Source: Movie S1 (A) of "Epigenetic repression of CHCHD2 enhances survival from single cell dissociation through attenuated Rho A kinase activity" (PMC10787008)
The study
The authors culture human pluripotent stem cells, mainly the H9 embryonic stem cell line, and test what the mitochondrial and nuclear protein CHCHD2 does in them, using CRISPR/Cas9 knockout and doxycycline-inducible re-expression, under several culture and drug stresses.

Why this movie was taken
It is the wild-type half of a pair comparing wild-type and knockout H9 cells after adding YM155, a small molecule taken up through the transporter SLC35F2 (10 nM in the matching figure). Single panel, transmitted-light imaging of live cells, apparently on an automated live-cell imager; no fluorescent marker, so grey levels show only cell and colony outlines and texture. Frame interval, total duration and scale are not given for the movie.

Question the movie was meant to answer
How do wild-type human embryonic stem cells behave over time after YM155 is added, as a reference for the knockout cells?

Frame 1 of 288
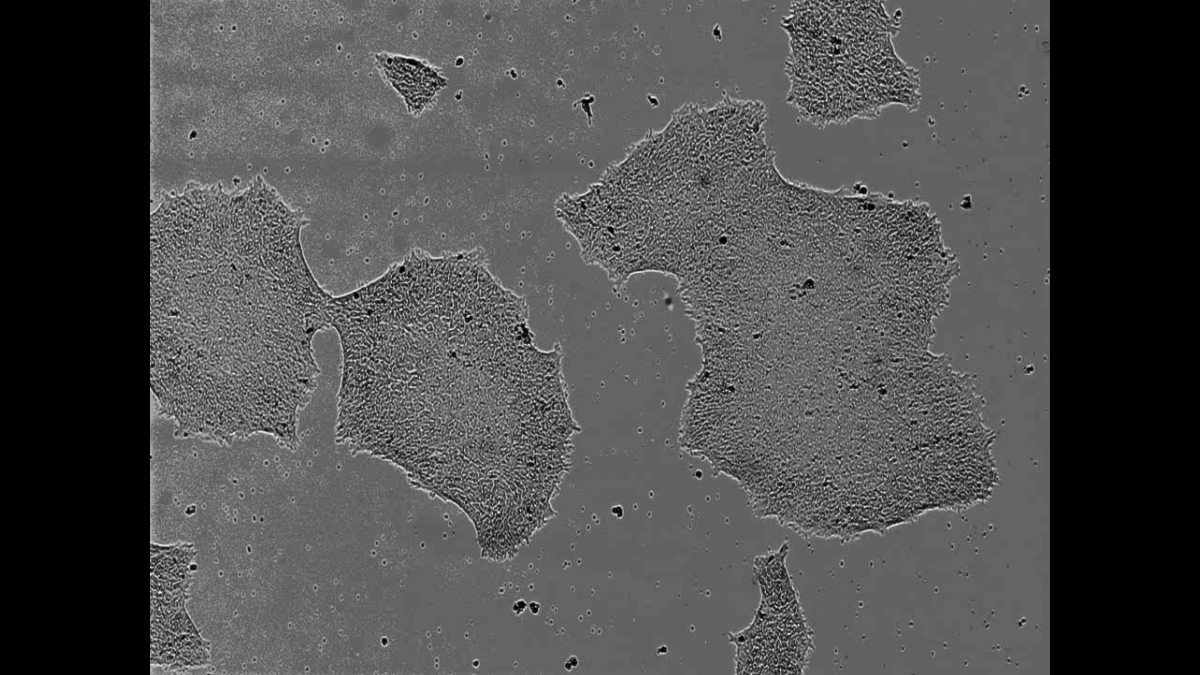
Human embryonic stem cells live as epithelial sheets: E-cadherin junctions bind each cell to its neighbours, integrins grip the coated dish, and both contacts sustain survival and pluripotency. Here the wild-type H9 cells form several healthy-looking colonies, from a small island of perhaps a few dozen cells to large continuous sheets. Their interiors are tightly packed without visible gaps, so cell-cell adhesion is intact. Rim cells push short, spiky protrusions onto bare substrate, while smooth inward-curving margins between anchored corners suggest a contractile actomyosin cable under tension. Two neighbouring colonies are joined by a narrow bridge of cells, either a recent fusion or an incomplete separation. Scattered dark bodies on and between colonies, including two pointed ones lying on the dish above the large colony, are probably dead cells and debris, a normal background in these cultures.

The experiment tests how this sheet responds to YM155, which enters human embryonic stem cells through SLC35F2 (PMC6532689). In other work YM155 damages DNA and lowers the anti-apoptotic protein survivin, but in pluripotent cells p53 accumulation and death precede the large fall in survivin (PMC6532689). These cells are also unusually ready to enter apoptosis after DNA damage (PMC3219675). CHCHD2, present here, has been reported to bind Bcl-xL and restrain Bax at mitochondria (PMC7849849), so its loss might be expected to speed death, although it could also act on drug uptake or damage. At this point the colonies are spread and cohesive, with no widespread rounding or detachment, which gives the baseline for any drug effect.

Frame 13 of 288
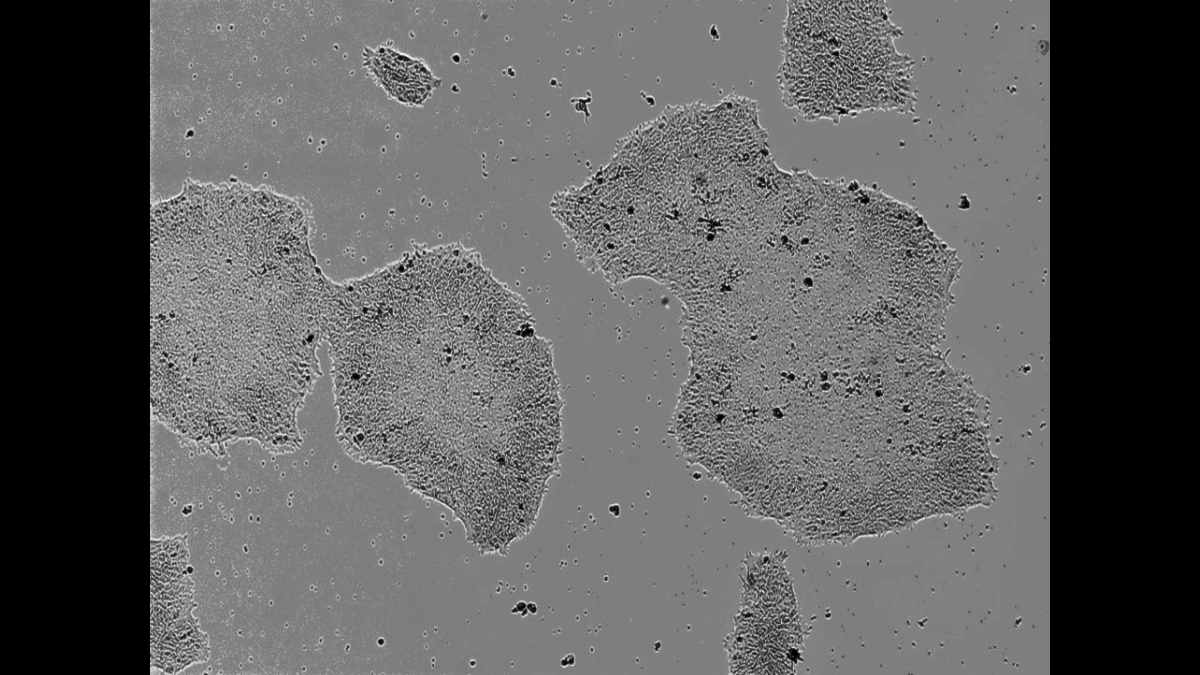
The sheets are still intact and spreading, so YM155 has not yet broken cell adhesion or stopped movement. The narrow bridge between the two neighbouring colonies has widened and the cleft below it has narrowed, which favours the fusion reading over incomplete separation. Rim cells have advanced into several inward-curving margins. On the large colony, the smooth upper bay has become shallower and rougher-edged, probably as lamellipodia replace or push past the contractile cable while E-cadherin contacts hold the sheet together. The small island has rounded from a triangle to an oval, as a cohesive group does when its anchored corners let go.

Meanwhile, dark rounded bodies have become more numerous within the colonies, often in small clusters. These are probably dying cells being squeezed out while their neighbours close the gaps, though some may be rounded for mitosis. That could be the first drug-induced apoptosis or ordinary turnover in crowded cells; without an untreated control, this movie cannot separate them.

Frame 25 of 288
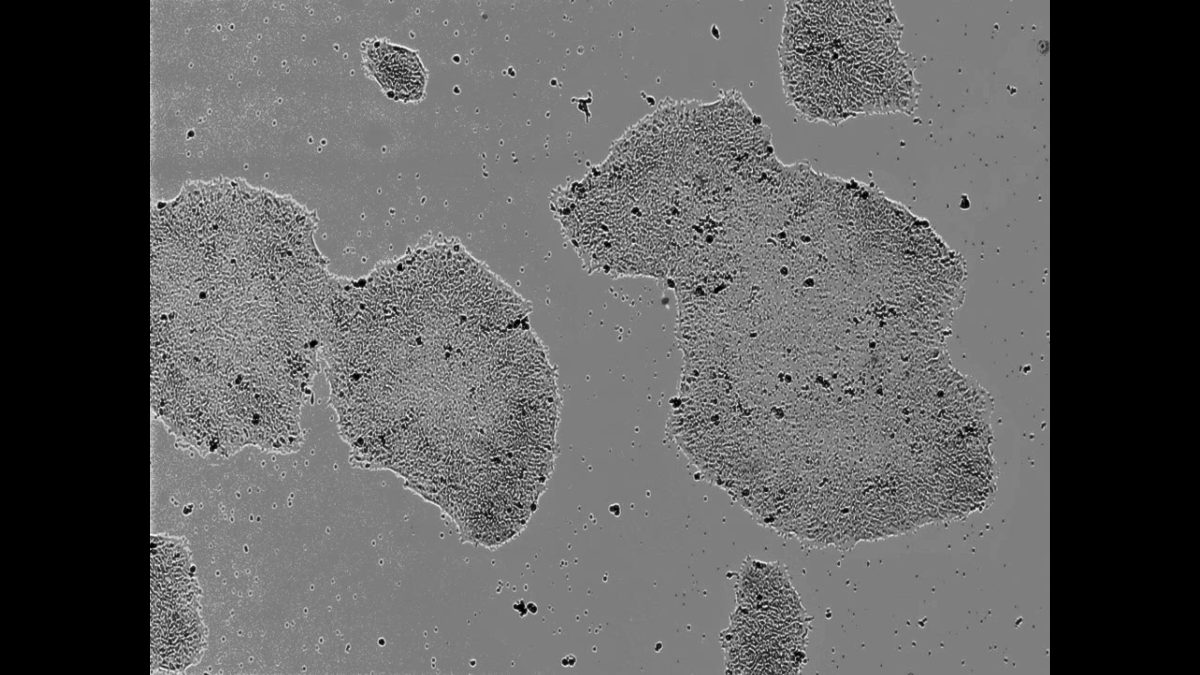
The wild-type sheets keep closing gaps between themselves, so adhesion and motility still work under YM155. The two neighbouring colonies are zipping together: cells on facing banks of the cleft advance, and by now thin protrusions appear to span it below the apex, pinching off a small pocket. New E-cadherin contacts probably form where such protrusions meet, then mature as actomyosin draws the banks together. On the large colony, the inward-curving bay has almost straightened as its rim fills in. A finger of cells or protrusions on the left colony's lower edge extended and then withdrew, a probing advance that failed to hold.

Elsewhere pointed margins are rounding off. The small island loses its projecting end but covers about the same area as before, and the middle colony's lower tip becomes blunter. Tension probably smooths these outlines as anchored corners let go, without any net loss of grip.

Dark rounded bodies increase modestly, now also along rims. Cell loss is probably continuing but scattered, with no holes opening in the sheets; division and drug-independent turnover remain possible contributors.

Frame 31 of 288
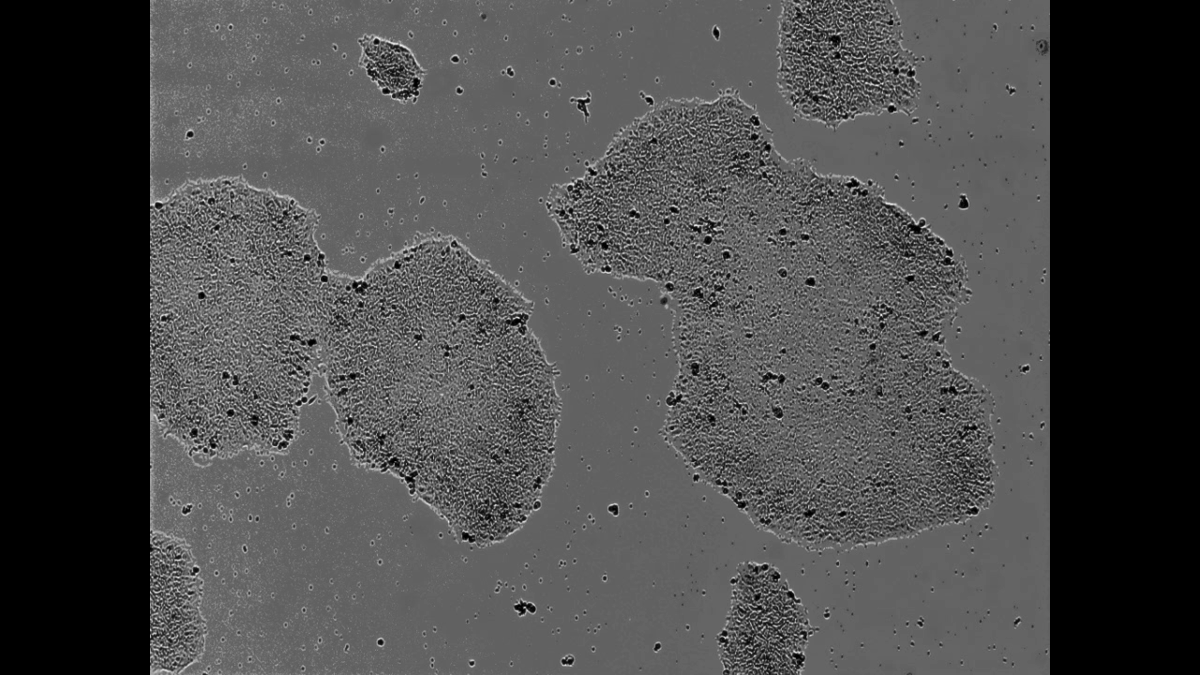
The wild-type sheets still spread and hold together, but rounded cells are now collecting along their rims. Dark bodies have multiplied on the middle colony's lower-left margin, including a new cluster on its smooth, cable-like stretch, and on the edges of the large colony and smaller islands. These are probably cells rounding up and dying, perhaps early YM155 toxicity. Mitotic rounding or dead cells carried outward could contribute, and the altered image contrast makes exact counts unreliable.

Living neighbours keep the margin continuous, and movement persists. A thin, rounded lamella has emerged from the left colony's lower edge, and cells have partly filled the notch in the large colony's upper rim. Between the joined colonies, thin cell material occupies the apex, but the cleft below is little narrower, so the earlier pocket has not clearly sealed and zipping is slow. The small island keeps its outline and footprint, so it is not yet retracting, but dark rounded cells now line its lower end: the first sign that this mostly-margin colony is losing cells.

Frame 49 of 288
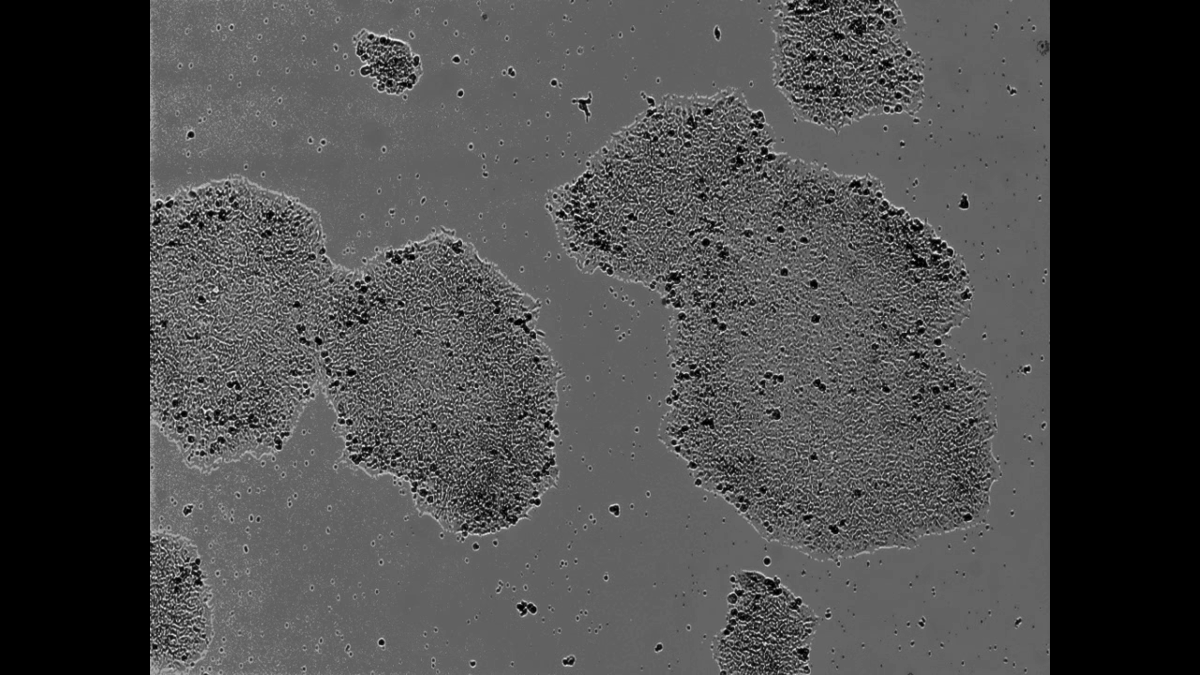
The wild-type sheets are now losing many more cells, mainly from a broad band behind their margins and from the smaller colonies. Dark, rounded cells have built up progressively into clusters along the upper and lower parts of the left colony, the large colony's left lobe and right shoulder, and the fusion zone. They cover about 6% of the band just inside the margins but only about 1% of the centres. Their steady accumulation favours drug-induced apoptosis over brief mitotic rounding, though no marker confirms it. Untreated wild-type colonies filmed in the same study also carry scattered rounded bodies while growing and fusing, so some of these losses may be ordinary turnover. Peripheral cells may be more vulnerable because they have fewer neighbours, carry more tension, or take up YM155 differently.

The small island is strongly affected: its smooth rim has become a knobbly border of rounded cells around a coarse interior, although it has not yet pulled in.

Elsewhere survivors keep adhesion and traction: the left colony's lower rim advances and fills its indentations, and cells occupy more of the cleft's apex. Death and spreading therefore coexist, with surviving neighbours probably closing gaps as cells are extruded.

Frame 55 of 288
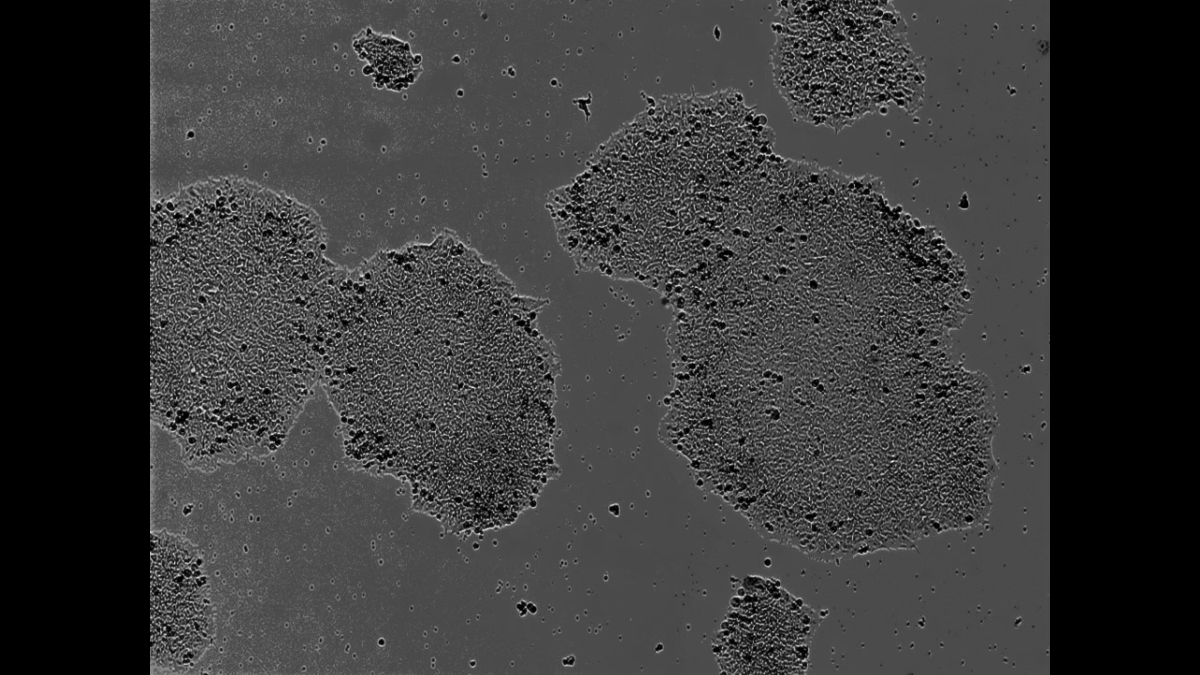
The wild-type sheets keep losing cells in the same peripheral band, but net spreading has nearly stalled. Rounded cells have clustered more densely on the middle colony's bank of the cleft and at its right edge, with smaller gains on the large colony's right shoulder. Their persistence in place again fits dying cells held on or between neighbours better than mitoses, which should flatten again. The apex of the cleft and the left colony's lower rim have barely moved, so the advance noted earlier has paused. Probably the marginal cells can still grip and stay joined, but deaths among them now offset forward movement.

Tension at the edge remains active: the middle colony's upper rim has drawn into a short smooth arc beside its peak, and a pointed protrusion stands out farther at its upper-right corner, suggesting contraction between anchored points. The small island stays clumped. The interiors look coarser, which could be cells contracting slightly, but the image contrast has changed too.

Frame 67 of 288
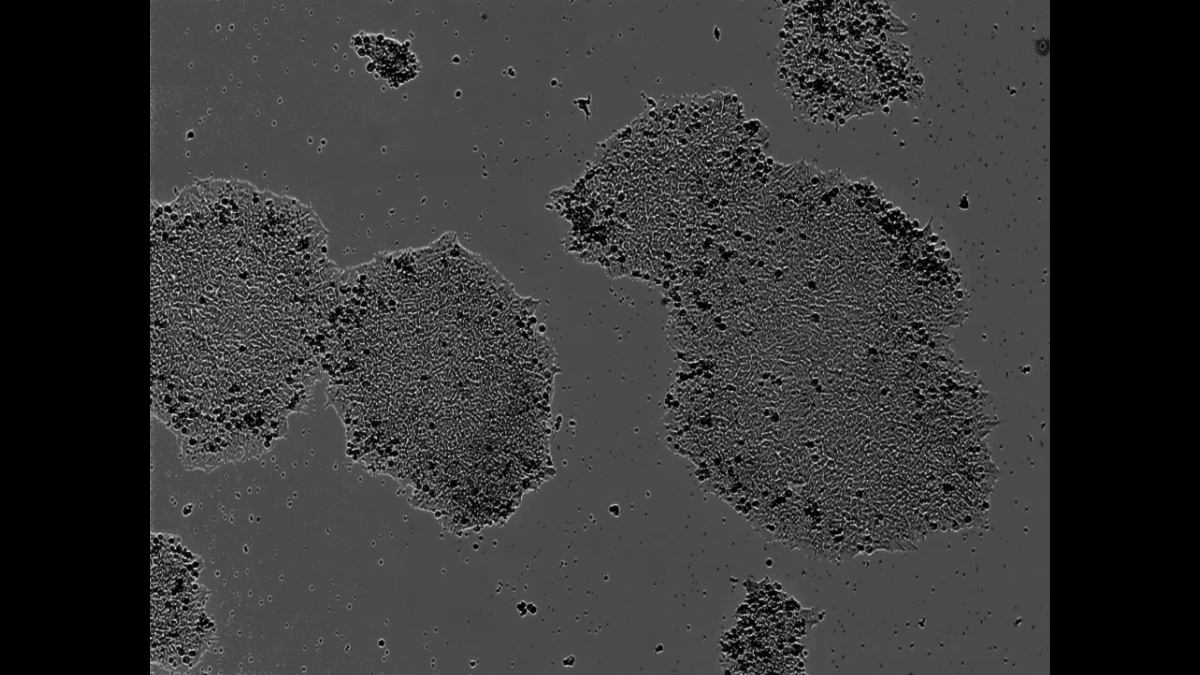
The wild-type colonies are shifting from stalled spreading to retraction, and the smallest are failing first. Rounded cells now pack most of the lower colony and have multiplied across the upper-right one, whose sheet is breaking into coarse clumps with a ragged, drawn-in edge. Small colonies consist mostly of margin, so this fits the earlier idea that peripheral cells are more vulnerable, though the cause remains unresolved. If YM155 is triggering apoptosis, caspases would be dismantling adhesions and driving actomyosin contraction, making cells round up and pull on their neighbours.

The large colony's left tip has condensed into a dense knot, and its right shoulder carries thicker clusters and a thin spike, probably a retraction fibre still anchored as the cell body withdraws. The middle colony's corner protrusion has pulled back, and a few rounded cells lie just beyond its right rim, probably shed. The larger interiors remain continuous, and the left colony keeps its thin lower lamella, so many cells still hold adhesion and grip.

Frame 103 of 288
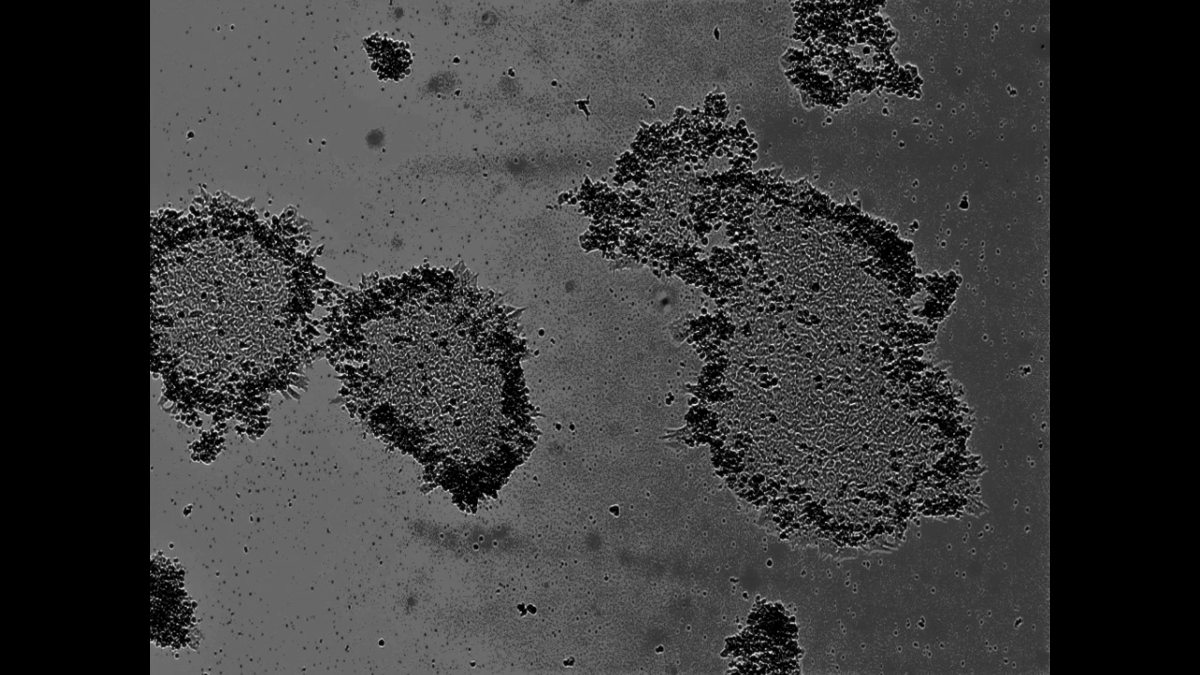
The wild-type sheets are now collapsing from the outside in, as death outruns the survivors' ability to fill gaps. The scattered peripheral clusters have merged, faster towards the end of the interval, into an almost continuous belt of rounded cells around each large colony, while the cores keep their flat, cohesive texture. The belt probably combines spreading apoptosis with contraction that piles rounded cells together. Core cells may be protected by denser contacts, slower cycling or lower YM155 uptake, but they may simply be delayed.

Margins have withdrawn, leaving fringes of spikes, probably retraction fibres still held by integrin adhesions. The left colony's lower lamella has been replaced by ragged clumps, so its grip has failed.

Holes now open in the large colony's upper lobe, the upper-right colony and the bridge between the neighbouring colonies, where the earlier fusion is being undone. The smallest colonies are compact clumps with little visible flat sheet left. Caspase cleavage of junctions would explain this loss of cohesion, though no marker confirms it.

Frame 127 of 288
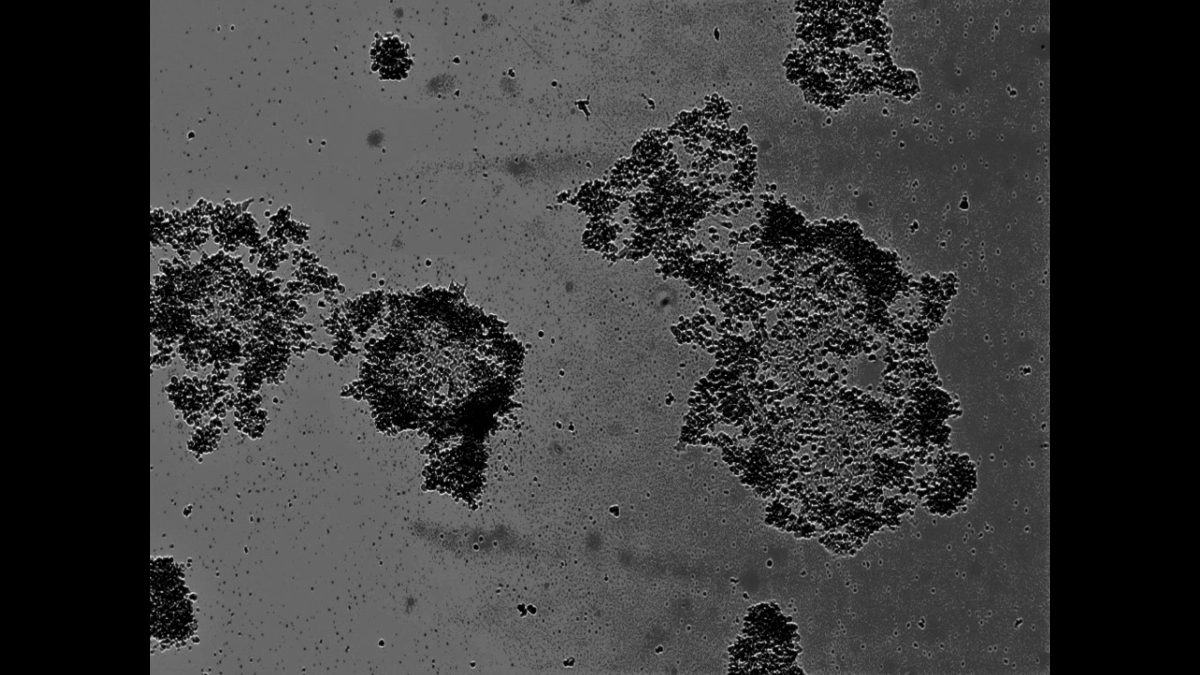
The cores are now failing too, so the wild-type centres were delayed rather than durably protected. Rounding spreads inward and takes over most of the left colony's flat core. The large colony's core stays mostly flat at first, then breaks into rounded cells late in the interval, with a new hole opening right of its centre. YM155-induced apoptosis may simply be reaching these cells later. Loss of neighbours could also contribute, because in other work human pluripotent cells that lose E-cadherin contacts overactivate ROCK and myosin, then bleb and die.

Still-connected cells pull hard as anchorage fails. The left core draws away from its own rim, leaving clumps stuck to the dish with gaps between. The middle colony contracts around a shrinking core, piling cells into a dense ridge and leaving its lower tip as a stub. The large colony's lower-right lobe balls up. Most retraction fibres have gone, and only a few cells still span the old bridge.

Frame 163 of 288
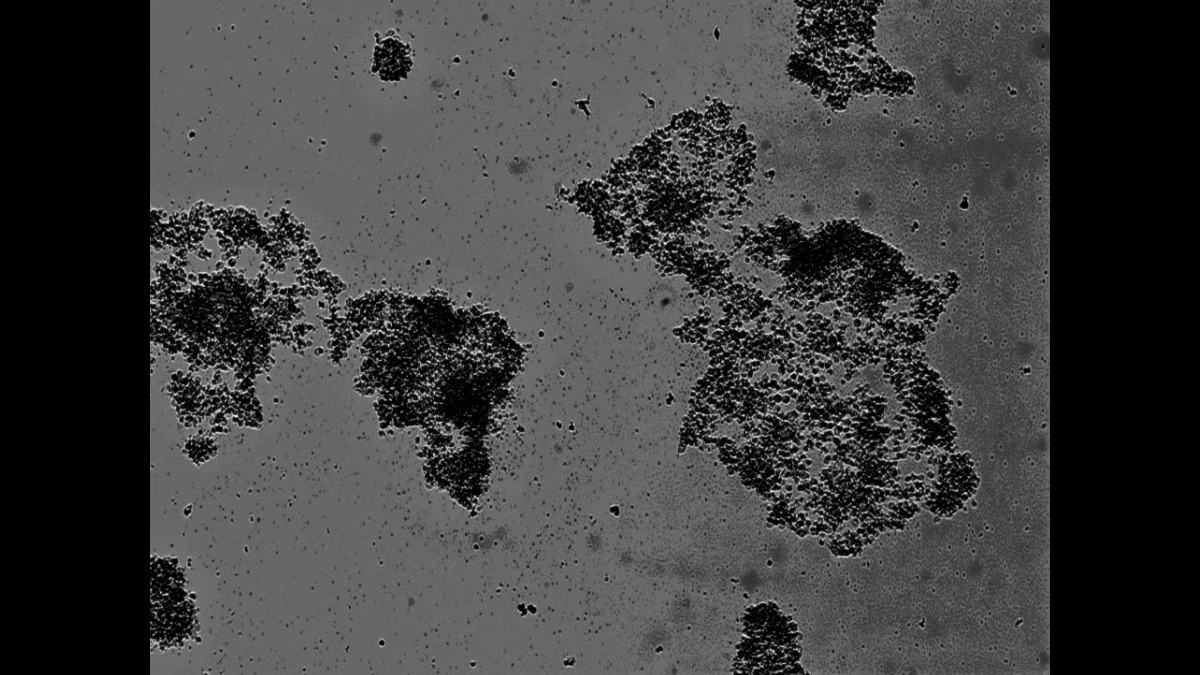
The wild-type sheets have now lost essentially all their flat epithelium, and active collapse is giving way to passive settling. Most change comes early: the middle colony's last flat core rounds up and is overrun as still-linked cells contract into a dense knot on its right side, and the left core condenses into a heap. In the large colony, the upper ridge bunches up and a gap opens between it and the upper-left lobe, while the core breaks into clumps separated by bare dish. A small cluster also separates from the left colony's lower edge.

Later the outlines barely move, and the densest knots loosen and spread slightly. Actomyosin tension has probably fallen as the cells die and run out of ATP, though grip lost to detachment could look similar. Rounded cells mostly stay in place, presumably held by residual adhesions and matrix. No sheet regrows, so CHCHD2's presence does not prevent this collapse; whether it delays it requires the knockout.

